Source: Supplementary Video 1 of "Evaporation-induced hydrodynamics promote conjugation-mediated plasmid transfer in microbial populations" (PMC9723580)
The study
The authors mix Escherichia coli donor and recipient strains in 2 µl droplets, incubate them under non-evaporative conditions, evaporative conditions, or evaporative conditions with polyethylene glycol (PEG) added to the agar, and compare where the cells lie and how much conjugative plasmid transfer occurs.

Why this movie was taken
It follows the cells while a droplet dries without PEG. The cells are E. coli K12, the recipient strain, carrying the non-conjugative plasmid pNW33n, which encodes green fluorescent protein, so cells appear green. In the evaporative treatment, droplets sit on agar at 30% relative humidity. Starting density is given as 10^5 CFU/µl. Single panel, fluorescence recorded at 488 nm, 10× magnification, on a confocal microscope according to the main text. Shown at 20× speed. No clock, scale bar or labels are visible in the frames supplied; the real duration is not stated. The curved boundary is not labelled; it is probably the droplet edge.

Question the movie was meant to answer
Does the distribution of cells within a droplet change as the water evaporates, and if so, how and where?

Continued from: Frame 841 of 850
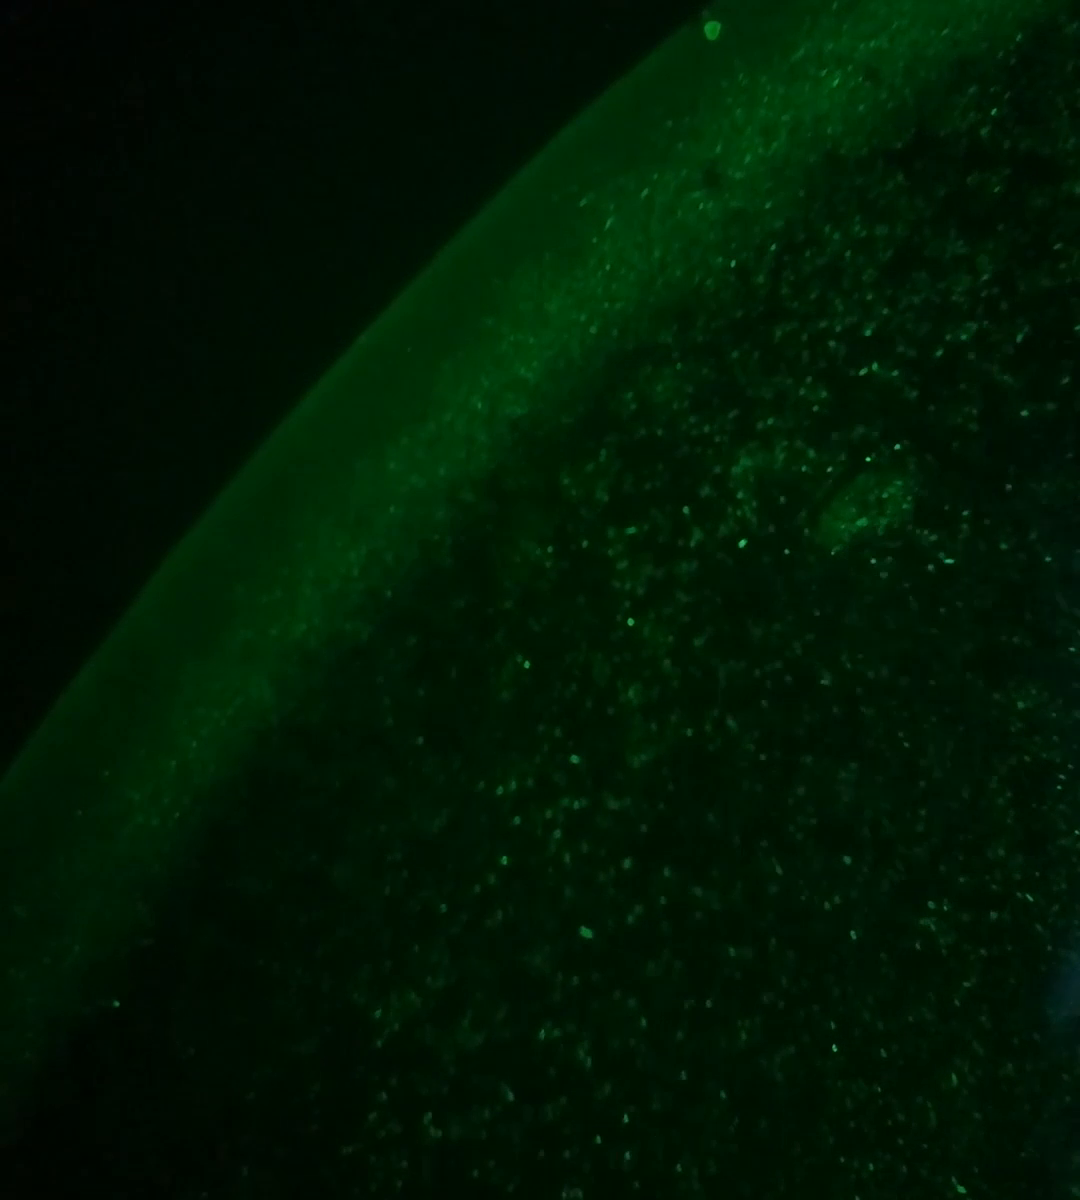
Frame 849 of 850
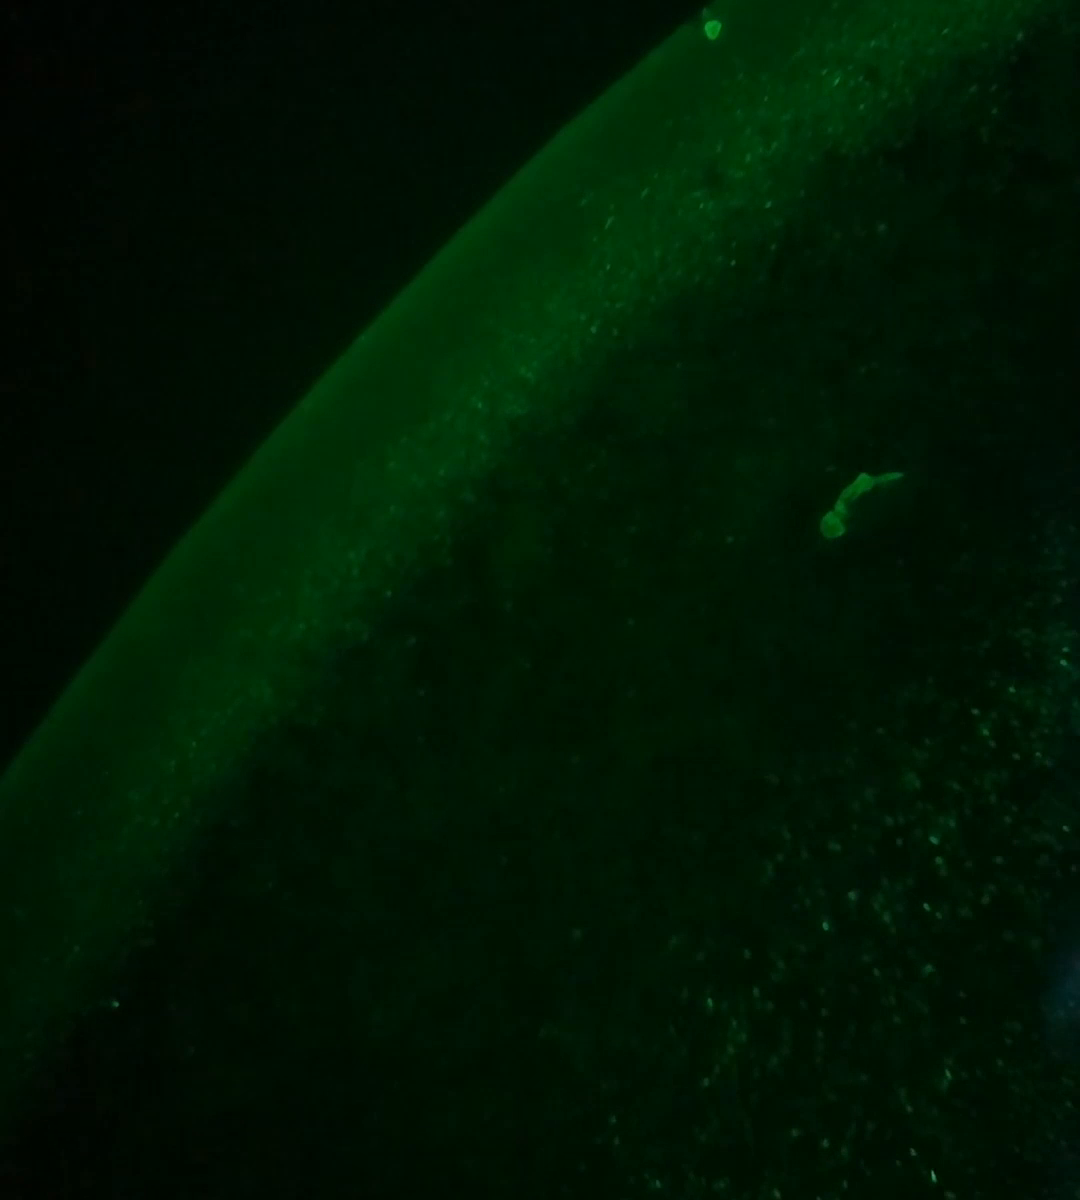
The drying front that has already dimmed the rim deposit now sweeps inward across the drop. Ahead of it, cells remain sharp; behind it, nearly all fade, first beside the deposit and then around the raft, until bright cells survive only in the deep interior. The rim band gains no thickness, so the vanished cells were not exported there, while its outer contact line brightens and sharpens, perhaps as the meniscus collapses. There is little pile-up ahead of the front, except that a patch of cells on the raft's rim side tightens and shifts slightly inward before fading; the last liquid may drag cells a short way. Faint traces remain where a few bright bodies lay. Most cells are therefore probably stranded in place and dimmed by drying, through weaker GFP fluorescence or altered focus and light scattering.

As the front passes, the raft brightens and shrinks into a compact, kinked strand without travelling far, as expected if capillary forces pull cohesive cells together.

Drying thus proceeds inward from the edge and leaves a dense rim, a stranded cluster and probably scattered interior cells, which favours contact locally.

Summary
The drop works as a capillary pump. The pinned edge probably loses water fastest, so liquid flows outward and carries GFP-carrying *E. coli* to the rim. The movie has no clock, so times are frame numbers. At frame 1 most cells are dispersed, with a faint band at the edge. By frames 41–317 cells drift radially outward and the band thickens inward, leaving a cell-poor strip beside it. The outward flow then accelerates: at moderate depth, cells move about four times faster at frame 581 than at frame 317. Near frames 449–497 part of the deposit breaks away as a raft and moves inward, slowing from about frame 600 and nearly stalling by frame 785, while other cells still move outward. A filament lodges at the deposit by frame 581 and is buried by frame 691, showing that the rim grows by adding cells at its inner face. Thickening quickens through about frame 830, when the band is at least eight times its starting width. Outward motion dies away near frames 825–831, stranding interior cells. From about frame 833 an apparent drying front dims the deposit and then sweeps inward; by frame 849 cells behind it have faded, cells deep inside remain sharp, and the raft is a compact strand.

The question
Yes: evaporation is accompanied by outward transport of cells and their accumulation in a broadening band at the pinned edge. Frames 1, 325, 581 and 785 show the thickening, frames 317–691 the accelerating outward movement, and frames 581–691 the retention. Redistribution is incomplete, because frame 849 still shows interior cells and one compact cluster.

The answer is clear in kind but partial in amount. Focus (including a refocus between frames 825 and 827), bleaching and meniscus optics prevent counting cells by brightness, and only part of one drop is visible. The study's companion movie of a drop under Marangoni convection, presumably the PEG treatment, looks different: its rim stays thin and buckles, while cells gather in patches farther in. The wide rim deposit is therefore not inevitable in a drying drop. The non-evaporating movie follows single cells at high magnification without an edge, so it cannot serve as a matched control, and evaporation is the probable cause rather than the proven one. Plasmid transfer cannot be judged: no donors are identified and GFP marks only cell position.

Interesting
The raft leaves the rim, moves inward and ends as a kinked strand (frames 449–849), and a few single cells near the rim drift inward at a similar pace (about frames 600–700). A slow inward flow along the drop's upper surface, as described in other drops (PMC5428518), could carry both; the raft's cells may be bound by adhesins or matrix, or held by a bubble or liquid surface. I am confident that the raft moves as a unit, but not of the cause. Depth stacks with tracer beads, and mutants lacking curli or antigen 43, would separate these.

Cells fade first in the deposit and then in most of the interior behind the apparent drying front (frames 833–849). Desiccation may weaken GFP fluorescence, or focus and scattering may change; displacement is less likely. I am moderately sure that most remain in place. Refocusing, rewetting, and a DNA stain with viability counts would test this.

One body is several times longer than its neighbours, turns as it passes the raft and lodges at the deposit (frames 501–581). It may be an undivided cell or a chain, carried passively. I am fairly sure of passive transport and unsure of identity. Membrane and DNA stains would show septa; a non-motile mutant would test transport.

